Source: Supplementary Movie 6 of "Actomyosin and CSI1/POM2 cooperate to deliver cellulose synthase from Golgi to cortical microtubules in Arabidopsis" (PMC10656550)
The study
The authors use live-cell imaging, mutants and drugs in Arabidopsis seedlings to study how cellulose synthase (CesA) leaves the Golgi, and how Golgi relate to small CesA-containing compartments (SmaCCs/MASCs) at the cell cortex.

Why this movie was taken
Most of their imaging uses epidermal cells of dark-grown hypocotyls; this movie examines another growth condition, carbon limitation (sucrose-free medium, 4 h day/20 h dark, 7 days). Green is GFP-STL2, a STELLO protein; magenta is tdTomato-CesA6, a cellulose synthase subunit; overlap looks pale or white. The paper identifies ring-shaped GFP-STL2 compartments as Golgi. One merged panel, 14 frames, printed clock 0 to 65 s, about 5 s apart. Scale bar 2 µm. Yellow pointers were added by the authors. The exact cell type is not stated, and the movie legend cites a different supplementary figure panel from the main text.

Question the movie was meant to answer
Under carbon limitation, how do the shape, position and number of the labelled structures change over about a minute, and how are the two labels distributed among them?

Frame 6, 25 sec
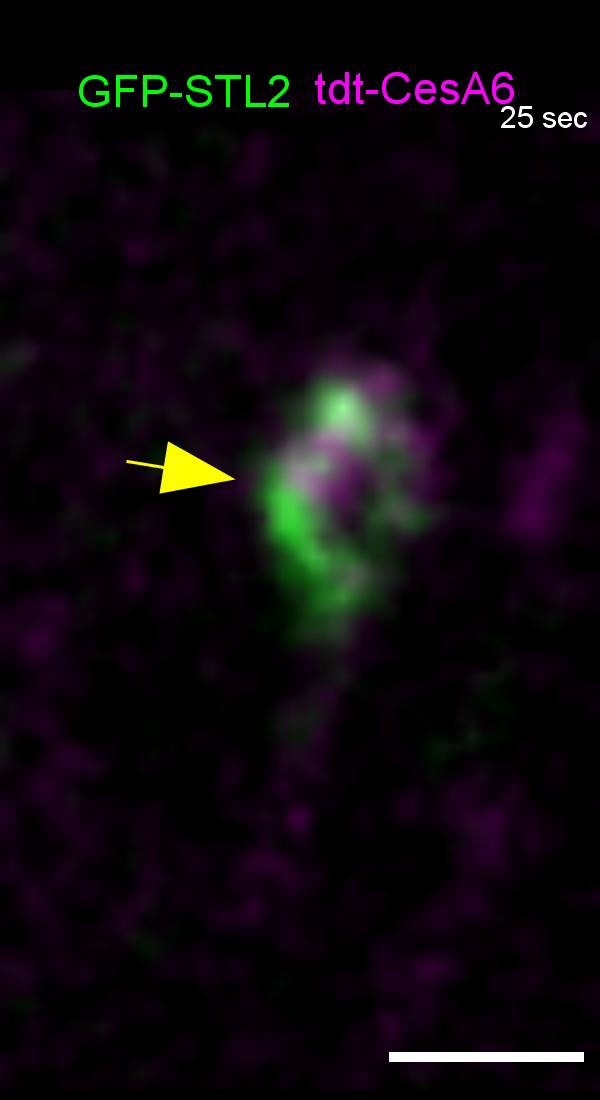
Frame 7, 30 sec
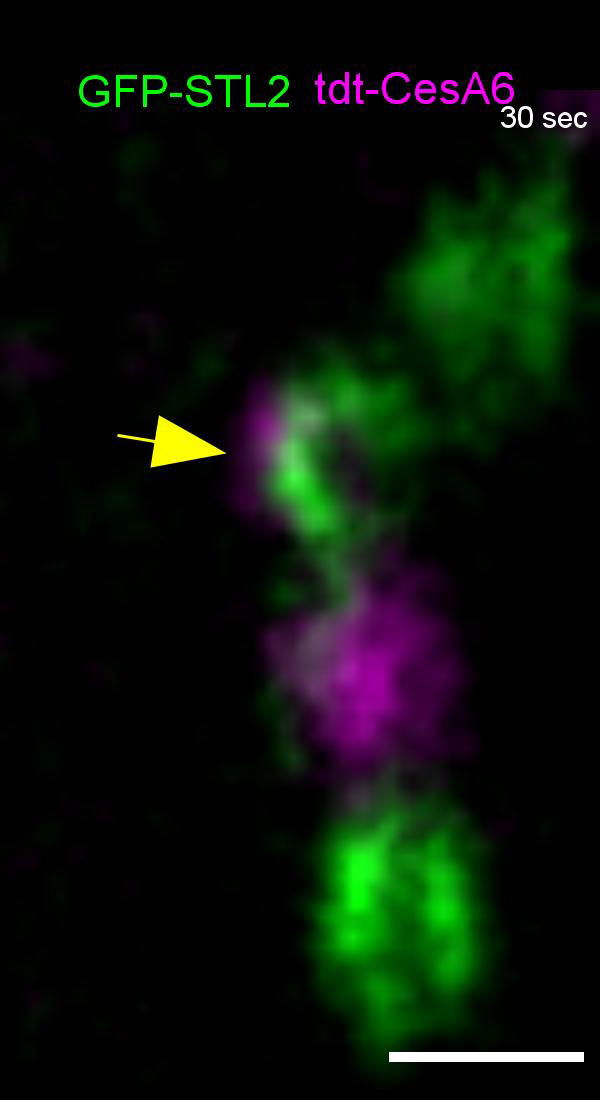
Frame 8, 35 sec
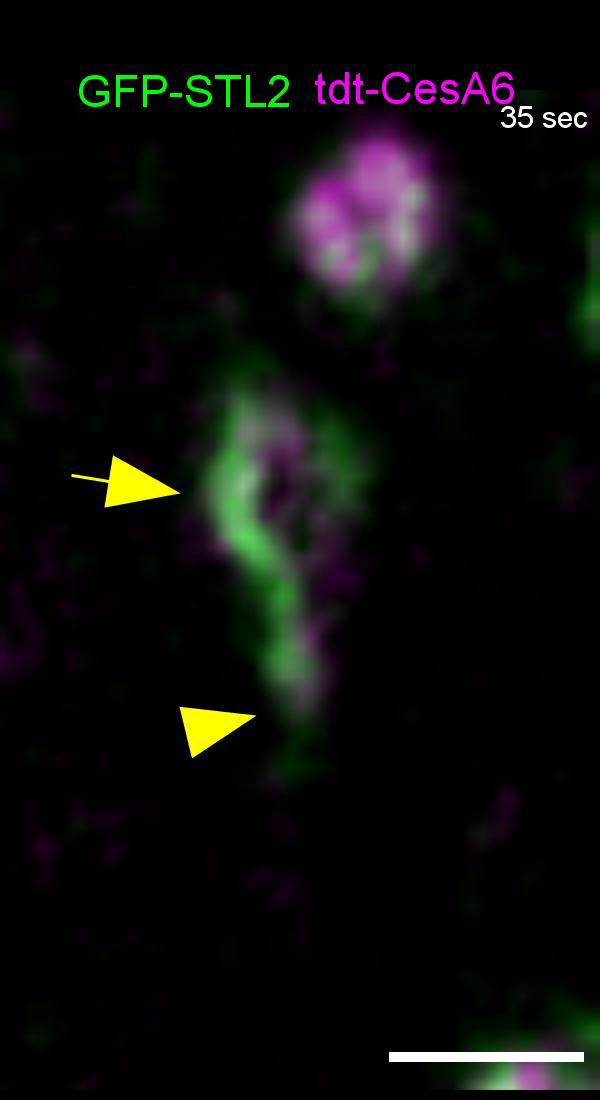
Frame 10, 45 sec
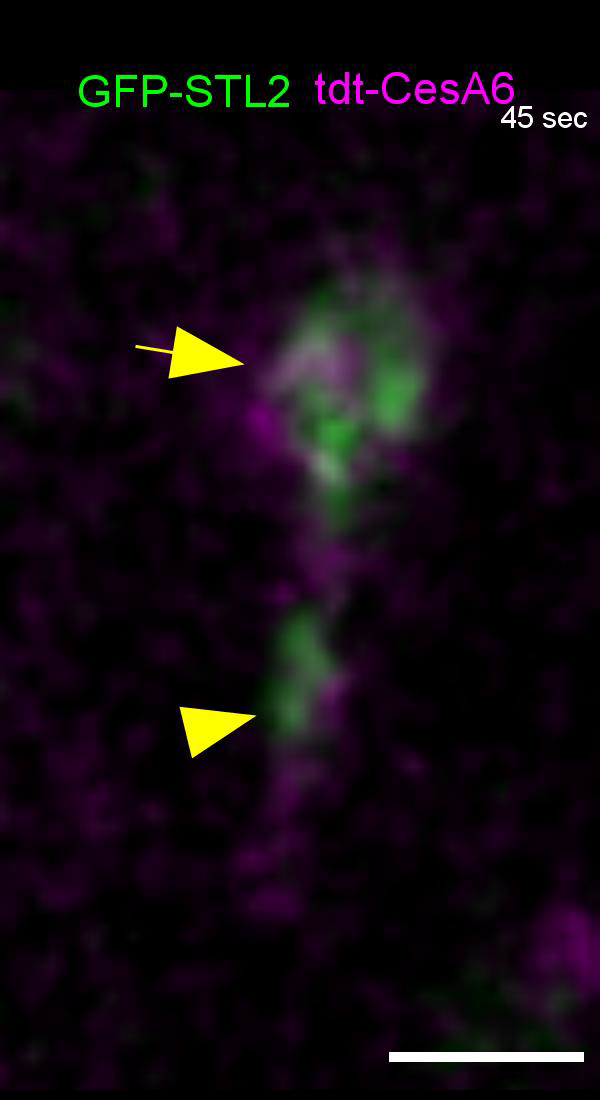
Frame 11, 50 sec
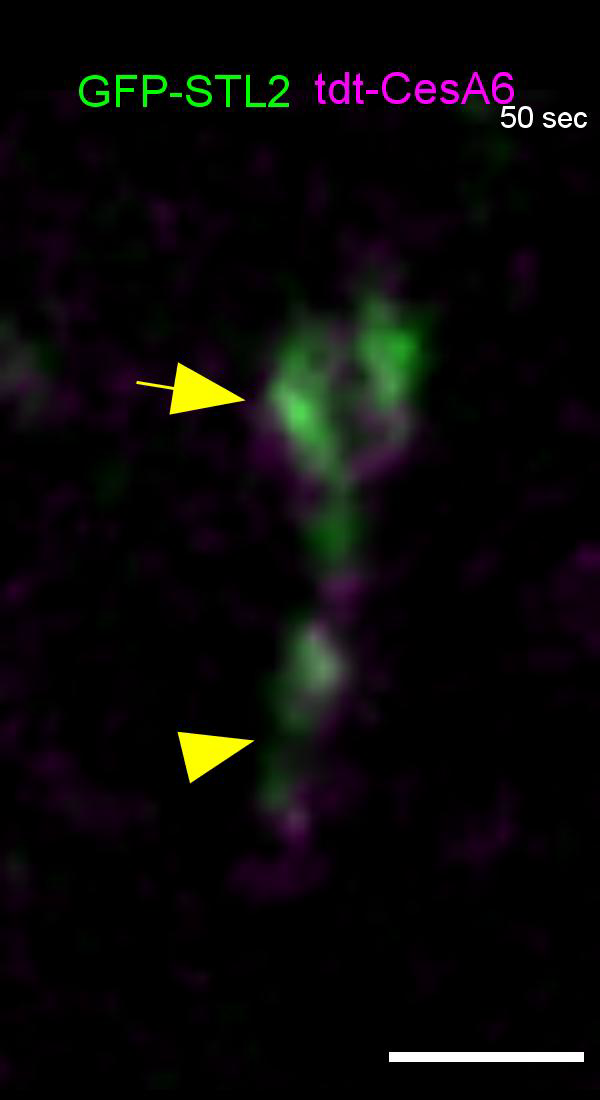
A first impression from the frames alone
A carbon-limited Golgi draws out a membrane tail and apparently leaves behind a compartment carrying both STL2 and CesA6. Frames: a ring-shaped Golgi (0 to 20 s) trails a faint streak at 25 s and a plain STL2 tail at 30 to 40 s. At 45 and 50 s a bridged swelling is present, at 55 s separate beads, and at 60 and 65 s a lone fragment with the ring gone from view. Known: Golgi stacks are the source of CesA complexes, and SmaCCs/MASCs are usually discussed as post-Golgi or endocytic carriers. Inference: a mobile Golgi can shed a cortical CesA compartment by being stretched, without a classical vesicle bud. The final cut is not resolved, and the ring's identity is inferred across 5 s gaps.

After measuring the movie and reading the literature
Moving Golgi leaves a piece behind: already published
In one filmed event in a sugar-starved plant, a moving Golgi body pulls out a tail that appears to break and leave a small piece behind, which is exactly what the paper says the movie shows; in the movie's 55-second frame the magenta channel is a shifted copy of the green one.

Three tests are missing and cannot be run on this movie: depth (no z-stack), continuity (no photobleaching), and what holds or pulls the tail (no cytoskeleton label). The claim is therefore limited to 1 event in 1 carbon-limited movie.

Within that limit the observation holds. A compact Golgi about 2 µm across stays put for 15 s, moves off, and lengthens to 3.6-3.7 µm as a tail is drawn out. At 45 and 50 s STL2 nearly vanishes between ring and swelling; at 55 s a gap of about 1 µm is at background; at 60 and 65 s only a short rod remains. The rod carries CesA6: 44 and 54 levels within its outline, above all 300 background placements (maxima 18 and 24), although only 55-59% of its pixels exceed the background's 99th percentile. The 30-40 s tail is not plain STL2, as the first reader wrote: CesA6 is there at 35 and 40 s.

Two results speak against a tidy cut. The fragment's STL2 sum rises from about 571k at 55 s to 1090k at 60 s; the neighbouring bead joining it, focus, display scaling, continued inflow or another compartment could do this. And CesA6 still bridges the STL2 gap at 45-50 s. I lowered my confidence to about 85%.

One frame must be set aside. At 55 s the magenta channel is the green moved 10 pixels and rescaled (r = 0.998); the other 13 frames do not behave this way. The paper's 55 s panel shows a different CesA6 picture, so a slip in assembling the movie is the simplest reading (inference). CesA6 at 45, 50, 60 and 65 s does not depend on it.

Support from elsewhere: 2 of 5 movies opened show the same sequence, both in other growth conditions (Movies 2 and 5). Movie 8 shows a tail that retracts; Movie 3 shows tails with STL2 but not SYP32. The kymograph in Supplementary Fig. 4h follows two separated traces for roughly 50 s.

Nothing here is new biology. The movie legend, main text and Supplementary Fig. 4e-h state and plot this event as Golgi-derived SmaCC/MASC formation under carbon limitation, and the paper counts rupture in 42 of 71 events in standard hypocotyl cells. The legend also names hypocotyl epidermis as the tissue, and shows that the movie's cited panel 4c should be 4g.

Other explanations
1. A thin tubule still connects fragment and Golgi, out of focus or below threshold. About 9%. For: single plane; CesA6 spans the STL2 gap at 45 s (55-75 levels vs 99th-percentile background 42) and 50 s; fragment STL2 rises at 60 s, as continued inflow would give. Against: STL2 at background in the 55 s gap, lone rod at 60-65 s, long separation in the kymograph. Decisive test (photobleaching, z-stack) not available; keyword search of the paper returned no FRAP.
2. An unrelated or additional compartment sits at or joins the place where the tail was. About 5%. For: other bodies cross the field at 30, 35, 60 and 65 s; STL2 rises at 60 s. Against: the fragment develops in place from the tail between 45 and 65 s, and the same sequence occurs in Movies 2 and 5.
3. CesA6 in the fragment is bleed-through or a display artefact. About 1% overall, but true of frame 12 as displayed. Against for the rest: at 45, 50, 60 and 65 s the channels differ in shape.
4. Tail collapse back into the Golgi, as in Movie 8. Excluded for the visible rod, since it remains at 65 s.

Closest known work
PMC10656550 (source, opened): same event, same data, same interpretation. Left as new: nothing in the biology; only the remark that frame 12's magenta is a copy of its green.
PMC4906169 (opened by keyword): STELLO proteins in Golgi regulate CesA assembly and trafficking; passages returned did not describe small compartments or tails.
PMC5665954 (not opened; abstract): RAB6 carriers in animal cells, fission coupled to kinesin and myosin II; same general idea, different organism, motors and cargo.
Author response says earlier CesA papers (2009) saw Golgi near SmaCCs/MASCs and read it as association; those papers were not opened.

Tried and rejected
- High 55 s colour overlap (Pearson 0.92) as evidence that both proteins share the beads: rejected, magenta is a shifted copy of green.
- Real bleed-through as the cause of that copy: rejected; one frame of 14, fixed 10 px offset, published panel differs. Frames of Movies 2 and 5 never exceed r = 0.76, though searched over smaller shifts (14 px).
- Conservation of total STL2 between Golgi and fragment: sums exist but were not used as proof, because display contrast varies (magenta background mean 1 to 17 levels) and other Golgi overlap; the rise at 60 s is reported as evidence against.
- Row profiles cross arrows and neighbouring Golgi in places; only gap regions were used.

